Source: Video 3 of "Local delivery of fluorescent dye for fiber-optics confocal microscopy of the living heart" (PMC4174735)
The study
The authors compare two ways of giving fluorescent dye to isolated, arrested, Langendorff-perfused Sprague-Dawley rat hearts for imaging with a hand-held-type fiber-optics confocal microprobe: through the coronary perfusate (a model of systemic delivery), or locally from a dye-loaded foam-agarose carrier around the probe tip.

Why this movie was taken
It is the sinoatrial node region in the perfusion arm; companion movies show ventricular and atrial muscle and the carrier arm. The perfusate is high-K/low-Ca Tyrode's solution with fluorescein sodium (1:50000). Single grey-scale panel, auto-adjusted for contrast: bright is dye, taken to lie outside the cells; dark is space without dye, taken as cell interiors. Imaging depth is about 26 µm, field 186 by 130 µm, acquired at 12 frames per second; no clock is printed. The blue bar is unlabelled (about 20 µm if the full field is shown). The file has no descriptive caption; its identity comes from its number and the text.

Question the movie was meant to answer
What tissue microstructure can be seen in this region when dye arrives by perfusion?

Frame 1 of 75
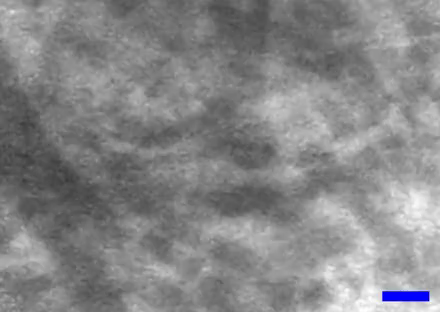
The sinoatrial node is the heart's pacemaker: small, weakly contractile myocytes that depolarise spontaneously, interwoven with fibroblasts, collagen, nerves and vessels. In other fiber-optics confocal work, atrial muscle shows a regular, striated extracellular space, whereas nodal tissue shows an irregular, reticular one (PMC4725960). Here low calcium should limit contraction, while high potassium holds membranes depolarised. That inactivates sodium channels in working muscle, but the node's centre lacks the main cardiac sodium channel (PMC3997424), so pacemaking there would have to stop through depolarisation acting on other currents. The dye reports neither voltage nor calcium. Fluorescein reaches the tissue through the coronary arteries, crosses capillary walls and spreads through the interstitium. Intact membranes largely exclude this small anion, so it should outline the node's architecture.

Dye has already reached the tissue by this first frame, so its arrival is not captured. It fills an irregular, branching extracellular space, with broad dye-rich patches that probably reflect abundant matrix, perhaps with small vessels. Between them lie dye-poor profiles, some elongated and roughly 10 µm wide, compatible with myocytes or small groups of them, lying without one shared direction. A wider dye-poor band, about 20 µm across, could be a bundle of cells or dense, poorly penetrated matrix. The borders are softer than the clefts in the companion muscle movies, perhaps because small, tangled cells overlap within the optical section. They prevent confident outlining of single cells, and nothing here identifies pacemaker cells specifically.

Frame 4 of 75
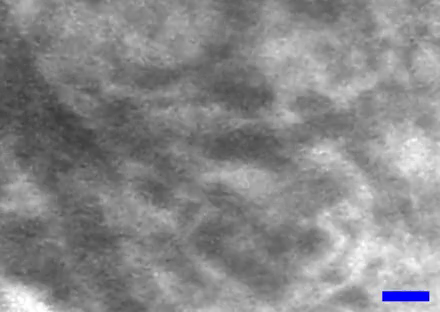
The node stays mechanically quiet over this quarter second. The whole tissue pattern slides together by about 22 µm, and neighbouring profiles keep their shapes and spacing. A contracting myocyte would shorten and distort its surroundings, so the hand-held-type probe probably moved across the arrested heart, although bulk movement of the tissue would look the same.

The dye distribution travels with the tissue. The same dye-rich patches and dye-poor profiles survive the shift, including one about 30 by 12 µm that is compatible with a myocyte or small cell group. That persistence supports real microstructure rather than noise, with no visible filling of the dye-poor spaces over this short time.

The shift brings in a rounded dye-poor area, roughly 50 µm across, partly enclosed by curved dye-rich strands. It is too wide for one nodal myocyte's diameter and may be a cell cluster wrapped in connective tissue, but without cell markers this remains a guess.

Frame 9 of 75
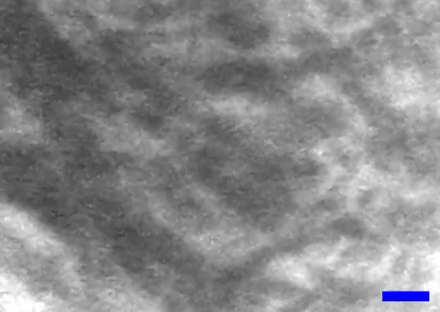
The arrested node again shows no sign of contraction: its profiles keep their shapes and spacing while the tissue slides as a whole by roughly 29 µm. Most of that comes in one jump of about 18 µm in the last twelfth of a second, after slower drift. A uniform, uneven slide like this fits a hand-moved probe better than a beat, though bulk tissue motion remains possible.

The slide shows that the wide dye-poor band runs obliquely for more than 100 µm and is joined at an angle by a thinner strand, about 10 µm across. Probably these are myocyte bundles crossing, consistent with the node's disorderly fibre directions. Beyond the band lies a dye-rich region with an unusually distinct, curved edge. It could be a perfusate-filled vessel or a broad connective-tissue septum, and its far border is out of view.

The rounded dye-poor area is now more fully enclosed by dye-rich strands, which fits a matrix-wrapped cell cluster but does not prove it.

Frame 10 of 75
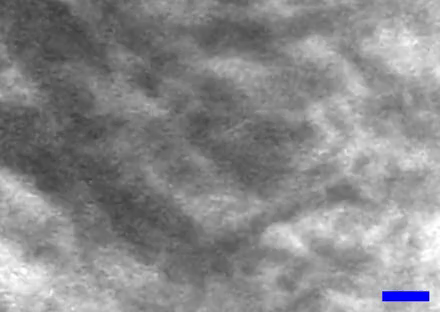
The arrested node is still being carried along as a block. Nearly all its profiles move about 15–17 µm in the same direction in one twelfth of a second, about as fast as the jump before. Two such steps in a row look like one continuing sweep, most simply the hand-moved probe crossing the surface. The slightly unequal displacement across the field is no evidence of contraction, because line-by-line scanning during movement can produce it.

The newly exposed tissue makes the dye-rich region beyond the wide band less likely to be a simple vessel. Its interior is uneven, with greyer patches among dye-rich ones, and its edge now grades into the band along part of its length. An interstitial septum holding some dye-excluding cells or dense fibres fits better, although a tilted vessel is not excluded.

The band and thinner strand remain joined, and small dye-poor profiles about 8–10 µm wide appear beyond the junction, compatible with myocytes cut across but not identifiable as such.

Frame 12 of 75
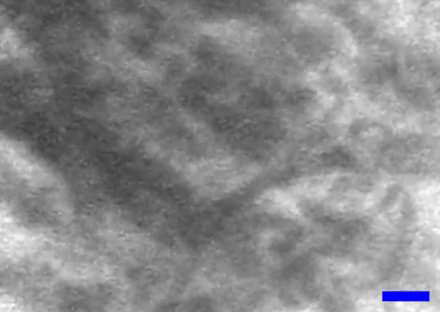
The arrested node still shows no contraction, and its movement under the probe is slowing. The tissue travels about 15 µm over these two steps, roughly 8 then 7 µm, against 15–17 µm in the single step before. Profiles keep their spacing, so the sweep fits a hand-moved probe losing speed; nothing shortens locally as a contracting myocyte would.

The slower motion lets the dye show the junction more clearly. The wide dye-poor band and the thinner strand meet in a V, and neither clearly continues beyond it. My earlier suggestion of crossing bundles now looks less likely than branching or merging, unless one bundle leaves the thin optical section.

Small details change more than the large ones. A dye-poor spot beyond the strand opens into an arch, about 18 µm across, around a dye-rich core. Probably the imaging plane has shifted slightly through interstitium between cells; a small vessel cut obliquely is also possible.

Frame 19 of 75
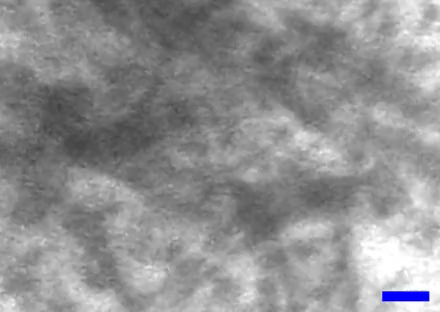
The arrested node still shows no contraction. The slowing I described was only a pause: the tissue travels roughly 80 µm in all, jumping about 26 µm in one step and 16 µm in the next, almost stopping (under 1 µm), then surging by about 18 µm in the last. This stop-and-go sliding always runs the same way and never swings back, and profiles roughly keep their shape and spacing, which fits a hand-moved probe better than any rhythm of the pacemaker.

The slide reveals the far side of the dye-rich septum, bounded by another dye-poor profile, bent and about 65 µm long. The septum appears to taper between this profile and the wide band, which favours a wedge of interstitium over a vessel. The new profile lies apart from the V, supporting the view that its arms end or leave the plane there.

Further on, dye-poor strips about 10 µm wide run at a steep angle to the larger profiles, probably myocytes or small bundles in mixed directions. Beside one lies an intensely dye-rich pocket over 20 µm wide, perhaps loose matrix or a vessel; its uniformity may be display saturation.

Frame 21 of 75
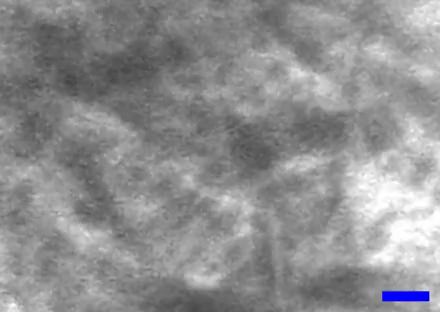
The arrested node again slides past as a block with no local shortening, covering roughly 25 µm in two steps, consistent with the probe still sweeping rather than a beat.

Fresh tissue clarifies how the dye-filled space is organised. The intensely dye-rich pocket extends over about 40 µm and is crossed by a greyer, streaked strand, so it now looks less like a single open vessel and more like loose matrix holding fibres or thin cells. A straight dye-rich line, about 3 µm wide and at least 30 µm long, runs beside a dye-poor strip. It is probably the cleft between neighbouring myocytes or small bundles, though a capillary could look similar. At its far end, broad dye-poor profiles lie crosswise to the strips, again fitting mixed cell directions.

The bent profile I described as one unit now separates into at least two dye-poor patches with greyer tissue between, so it may be adjacent cells or clusters; a small focal shift could contribute.

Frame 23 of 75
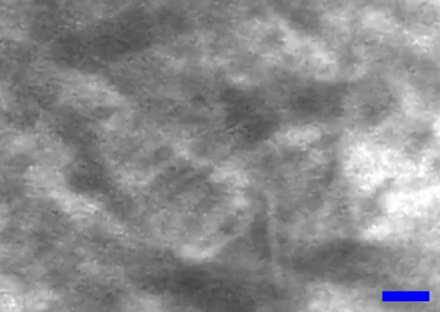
The arrested node stays quiet, and the tissue slide is slowing again: about 8 µm, then 4 µm, with no local shortening, which still fits a hand-moved probe losing speed.

The slower movement supports the view that the dye-rich pocket is not a single open vessel. The greyer strand crossing it travels with its surroundings and persists, dividing the pocket into two dye-filled lobes, so it is probably fibres or thin cells fixed within loose matrix. Its modest widening may reflect a small focal shift.

The crosswise dye-poor profiles are now better exposed, each roughly 40–50 µm long and about 15–20 µm wide, with dye-rich interstitium on their far side. Those widths suggest small myocyte groups more than single nodal cells, although dense matrix could also exclude dye. The straight dye-rich line, now traceable for about 35 µm, fades between them. That fits a cleft separating cells or bundles where orientations change; a capillary leaving the optical section remains possible.

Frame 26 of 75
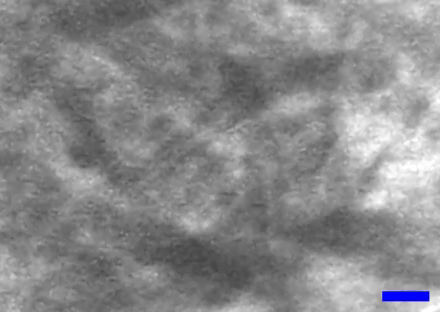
The arrested node stays quiet. The tissue barely moves at first (about 1–2 µm), then slides about 5 µm per step, roughly 12–13 µm in all. Its larger profiles keep their spacing, so the probe has probably resumed drifting and no myocyte is visibly shortening.

The finest dye-filled spaces change most. The straight line stays visible through the first two steps, its upper end appearing to curve toward a dye-rich patch. Meanwhile a second faint line, about 50 µm long, emerges roughly parallel to it beside the dye-rich pocket. Both are almost lost by the last frame, while broad profiles persist. Structures this thin probably left the focal plane, with motion blur contributing; dye would not be expected to clear selectively in a twelfth of a second. The curved end keeps a capillary plausible, though a cleft rounding the end of a bundle fits too.

The greyer strand in the pocket now looks darker and sharper, supporting a slight focal shift and a fixed strand of cells or fibres within matrix.

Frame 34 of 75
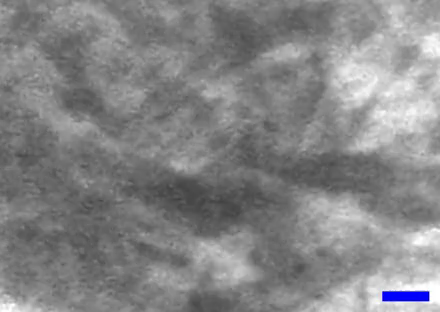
This interval gives the clearest test of the arrest. For about six steps, half a second, the tissue drifts only some 2–3 µm in all, and no part moves more than about 1 µm relative to its neighbours. A rat heart at its usual rate would have beaten about twice in that time, so a local twitch larger than this is unlikely. The tissue then slides again, about 4 µm and 16 µm in the last two steps, probably because the probe moves on.

During the rest, the straight dye-rich line reappears as a faint trace about 30–35 µm long, then is lost as the slide resumes. It was therefore hidden before, not emptied of dye, which supports a fixed narrow space, either a cleft or a capillary, near the limit of what focus and motion allow. The same resting tissue dims by about 4%, most in its dye-rich spaces, probably by bleaching; slow washout is possible, but dye-poor profiles do not fill.

The slide corrects my length for one crosswise profile: it continues through an offset lobe for at least 65 µm, out of view. At nearly 20 µm wide, it is probably a bundle or overlapping cell groups rather than one nodal myocyte. Dye-rich interstitium beyond it is broken by a thin dye-poor sliver, perhaps a lone myocyte or a fibre strand.

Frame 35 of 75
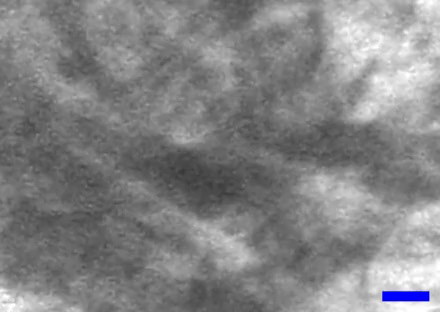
The arrested node stays quiet, but its spacing does not hold quite as rigidly as before: profiles at the leading side move about 15 µm in this step, the middle ones about 11 µm and the trailing ones only 5–6 µm. The effect is a slight apparent stretch. A smooth gradient across the whole field, with no shortening focus, fits line-by-line scanning while the probe slows better than a contracting bundle, although uneven tissue drag is possible.

The dye now traces the interstitium beside one crosswise dye-poor profile more continuously. What looked mainly like a separate patch joins a fainter oblique strand, together roughly 60 µm long and following the profile's flank. It is probably a connective-tissue cleft along a myocyte bundle, better aligned with the optical section; a vessel remains possible.

The greyer strand within the dye-rich pocket persists, about 20 µm long and 6–8 µm wide, still fitting thin cells or fibres fixed in matrix.

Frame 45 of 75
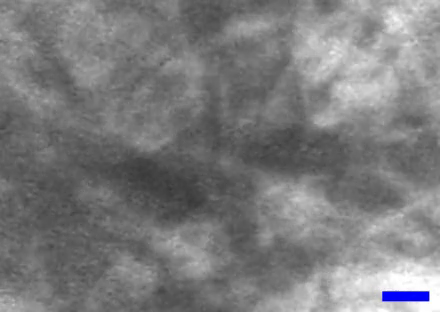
The arrested node stays quiet, and the sweep that carried it changes course. The tissue rests for about four steps (under 1 µm each), then gathers speed to roughly 2–4 µm per frame, about 15–18 µm in all, nearly at right angles to its earlier travel. Profiles tighten by about 3–5% along the new direction over nine steps. So slow a change looks unlike a twitch; the probe dragging or tilting on pliable tissue is more likely. The same tissue also goes on dimming, by about 7% over seven frames, probably from bleaching.

Slower drift and a slight change of focal plane probably explain what the dye now resolves. Fine dye-rich lines return between the steep dye-poor strips, at least two of them 20–30 µm long and converging slightly. Their reappearance supports fixed narrow spaces, either clefts between myocytes or capillaries. Conversely, the interstitial strand I described as continuous along a crosswise profile breaks back into separate patches, so it lies only partly in this plane.

The other crosswise profile now shows a rounded end about 40 µm along, with greyer tissue before the offset lobe. My single 65 µm bundle is therefore more likely two adjoining cell groups. A new dye-poor spot, 7–10 µm wide, travels within the dye-rich matrix, compatible with an obliquely cut cell of unknown type.

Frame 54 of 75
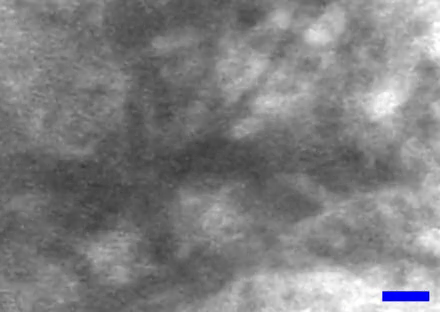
The arrested node stays quiet while the tissue slides about 33 µm, still in its new direction: roughly 2–4 µm per frame through most of the interval, then about 9–10 µm in the last step. The larger profiles keep their order, with a further gradual tightening of about 3% along the drift, fitting a probe that drags pliable tissue and then jumps rather than a twitch.

The dye now shows the pocket to be more finely divided than the two lobes I described. Its broad outer lobe breaks into smaller patches separated by oblique dye-poor streaks, roughly 4–8 µm wide. Since this happens within a few frames, a slight focal shift through matrix holding thin cells or fibres is more likely than dye leaving.

The interstitial strand beside the crosswise profile is continuous again, as a gently curved line about 60 µm long. That suggests a persistent cleft or capillary going in and out of the plane. The fine lines between the steep strips fade midway, but by the last frames one is visible again, about 25–30 µm long between two dye-poor strips, so it too is a lasting structure.

A new dye-rich spot, about 12–15 µm across, slides into view; it could be a small vessel or a matrix pocket. The large dye-rich area beyond the strand shows a longer curved border, probably broad interstitium.

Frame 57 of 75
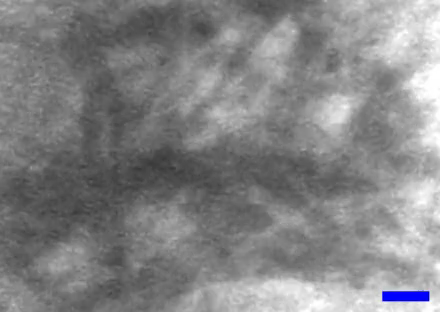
The arrested node stays quiet, and the tissue slides about 22 µm in steps of roughly 7, 10 and 4 µm. Neighbouring profiles keep their order without local shortening, so the probe is probably slowing again after a surge.

The slide brings in another broad dye-rich area, more than 40 µm long and saturated in places, probably abundant matrix although a larger vessel remains possible. Between it and the dye-rich spot lies a dye-poor profile, about 20 µm wide and over 30 µm long, compatible with a small cell group. The spot briefly looks drawn out, then compact again at about 15 µm, so its outline cannot yet separate a vessel from a matrix pocket.

Inside the pocket, the oblique dye-poor streaks soften into a finer, roughly parallel grain, as expected if the plane is crossing layered fibres or thin cells. The curved strand beside the crosswise profile becomes patchy again, which fits a narrow space lying only partly in focus.

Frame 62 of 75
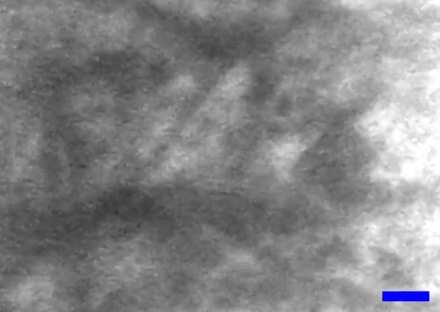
The node stays quiet, and its tissue slides about 25 µm, slowly at first (roughly 2–3 µm per step), then 5–6 µm, with a last jump near 9 µm. The path bends obliquely, so the tissue now partly retraces the movie's first, long slide. The larger profiles travel together without local shortening, so the probe has probably turned and begun another sweep.

The dye-poor profile beside the dye-rich spot now looks like a wedge, widening from a narrow tip to about 30 µm, so my 20 µm width was too small. That breadth suggests a myocyte group or dense matrix. The spot becomes angular and lies against the wedge's straight flank, favouring interstitium filling a gap between cells over a round vessel. Beyond the wedge, a greyer strip interrupts the broad dye-rich area, which also favours matrix over one large vessel.

Inside the pocket, an oblique dye-poor streak about 4–5 µm wide becomes traceable for some 35 µm, then softens in the jump. It is probably a fibre bundle or thin cell blurred by motion or a small focal shift.

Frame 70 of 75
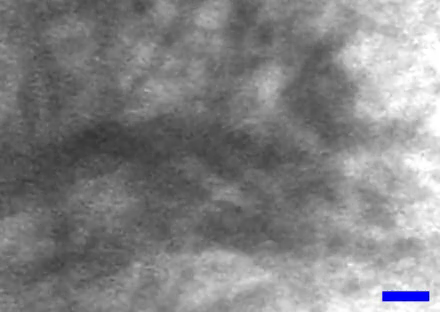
The node stays quiet, and its tissue slides roughly 28 µm: about 4 then 10 µm in the first two steps, almost stopping for three (near 1 µm each), then 3–4 µm per frame. The slide has swung back to the direction of the movie's first sweep, reversing the preceding turn. With no local shortening, this single change of course fits a hand-guided probe rather than a beat.

The pause lets the pocket's oblique dye-poor streak sharpen and extend to about 45 µm, before it fades and partly leaves view. A rounded dye-poor spot, 6–8 µm wide, travels with the tissue throughout, compatible with a thin cell cut across.

The wedge loses its straight flank and becomes rounder, while the dye-rich spot beside it narrows to about 10 µm, probably as focus shifts. Their angular fit is therefore weaker evidence against a vessel than I suggested.

On the far side of the crosswise profiles, the change of course brings back the broad dye-rich area with the curved border that I described beyond the interstitial strand. It now shows a domed edge over 60 µm wide, and its streaked interior favours matrix over an open vessel. Between it and the pocket, a gently arched dye-poor band runs more than 100 µm, probably a myocyte bundle or overlapping groups.

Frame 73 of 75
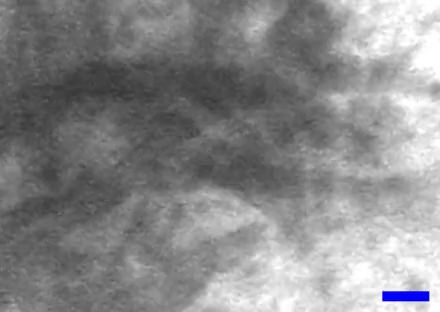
The node stays quiet while its tissue slides about 25–27 µm, gathering speed from roughly 4–5 µm in the first step to 9–14 µm in each of the next two. With no local shortening, the probe is most likely beginning another sweep.

The slide corrects my picture of the dome: it is not mainly one broad dye-rich area. Dye instead fills an arched crescent, up to about 15 µm wide, whose thinner end hooks down around greyer, less dye-filled tissue. Interstitium wrapping the rounded end of a cell group is a likely reading, although an obliquely cut vessel could also give such a curve. Farther on, a saturated dye-rich area meets this greyer tissue along an oblique border, probably more matrix.

Just outside the crescent, a dye-poor profile about 40 µm long and 12–15 µm wide becomes more distinct, compatible with a small myocyte group. The longer band persists, but its arch looks flatter, probably through scan distortion as motion quickens.

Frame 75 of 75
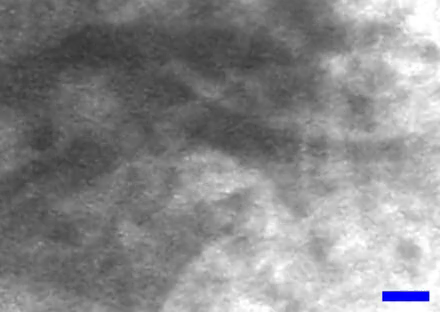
The node ends the movie quiet, its tissue sliding about 16 µm at roughly 6–10 µm per step without local shortening, so the probe is probably still sweeping. An isolated rat heart normally beats several times a second, so about six seconds without a recognisable beat agrees with the high-potassium, low-calcium arrest.

The dye now argues more strongly for interstitium than a vessel. The crescent's hooked limb broadens and merges with the saturated dye-rich area, so the two probably form one continuous matrix space around the greyer tissue, which itself looks patchier. A grey tongue tapers to a point beside the limb, and a dye-poor spot about 10 µm wide lies in the matrix, compatible with a cell cut across.

Overall, perfused dye shows dye-excluding profiles in mixed directions within abundant interstitium, resembling known nodal architecture. It cannot separate pacemaker cells from other cells or dense matrix, or clefts from capillaries.

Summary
The sinoatrial node paces the heart with small, spontaneously depolarising myocytes embedded in connective tissue. Here high potassium and low calcium should suppress contraction, while fluorescein delivered through the coronaries occupies extracellular space and is largely excluded by intact cells. The dye reports structure and movement, so electrical silence in the pacemaker cells is assumed, not shown.

Dye is already present at 0 s, so the movie shows its distribution, not its arrival. Over about 6.2 s no rhythmic beat appears. The best test is a rest of about half a second (frames 26–32), when no part moved more than about 1 µm relative to its neighbours; small shortening during fast slides could escape notice. Otherwise the tissue slides in surges and pauses: about 250 µm one way, then roughly at right angles, then obliquely, and finally back to its first direction. This suits a hand-moved probe, so most changes come from new tissue or shifts in focus rather than physiology. Tissue that stays in view dims by about 1% per frame, as in companion movies, probably through bleaching.

Successive regions show a V-shaped junction of dye-poor bands (about 0.9 s), a streaked dye-rich pocket beside broad dye-poor profiles (about 2.8 s), more finely divided matrix beside a wedge-shaped profile (about 4.7 s), and a dye-rich crescent merging with a larger matrix area (about 6.2 s). Fine dye-filled lines fade and return, suggesting narrow spaces moving through focus.

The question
The movie answers this partly. Perfused dye reveals irregular, abundant extracellular space around dye-excluding profiles lying in several directions. Frame 1 shows elongated profiles about 10 µm wide, frame 12 the joined bands, frame 34 broad profiles beside the streaked pocket, frame 57 finer strands within it, and frame 75 matrix around greyer tissue. Two companion movies that look like working muscle (Videos 1 and 2) instead show long, parallel, sharp dye-filled clefts. Their alignment index was 0.64–0.84, against 0.14–0.27 here (0 for no shared direction, 1 for perfect alignment). Other work reports the same contrast, striated in atrial muscle and irregular and reticular in nodal tissue (PMC4725960), so the pattern agrees with the stated location.

Cell boundaries are rarely distinct. The movie cannot identify pacemaker cells, separate single cells from clusters or dense matrix, or reliably tell clefts from capillaries. Video 6, probably nodal tissue with the carrier, is similarly irregular, but single movies cannot show which delivery outlines tissue better.

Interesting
First, two dye-poor bands meet in a V, and neither clearly continues beyond it (frame 12). Myocyte bundles may branch or merge there, which could shape conduction. I am confident of the junction in this plane, but not of its cell type. A z-stack with HCN4 and connexin labelling would test it.

Second, fine dye-filled lines, about 3 µm wide, vanish and reappear (frames 21–54). They could be clefts between myocytes or capillaries, which measure about 3–8 µm in the mouse node (PMC8259512). I am fairly sure they are real structures and unsure which. An endothelial lectin plus a large dextran retained in vessels would separate these choices.

Third, dye-rich areas fill more of the last view: bright dye covers about 26% of frame 75, against 9–18% in most earlier views. The probe may have crossed toward a matrix-rich part of the node or its border. My confidence is low, because tissue that has just entered is less bleached, and depth, probe contact and contrast adjustment could contribute. Tracked imaging at fixed gain and depth, followed by collagen and HCN4 staining at the same site, would test this.

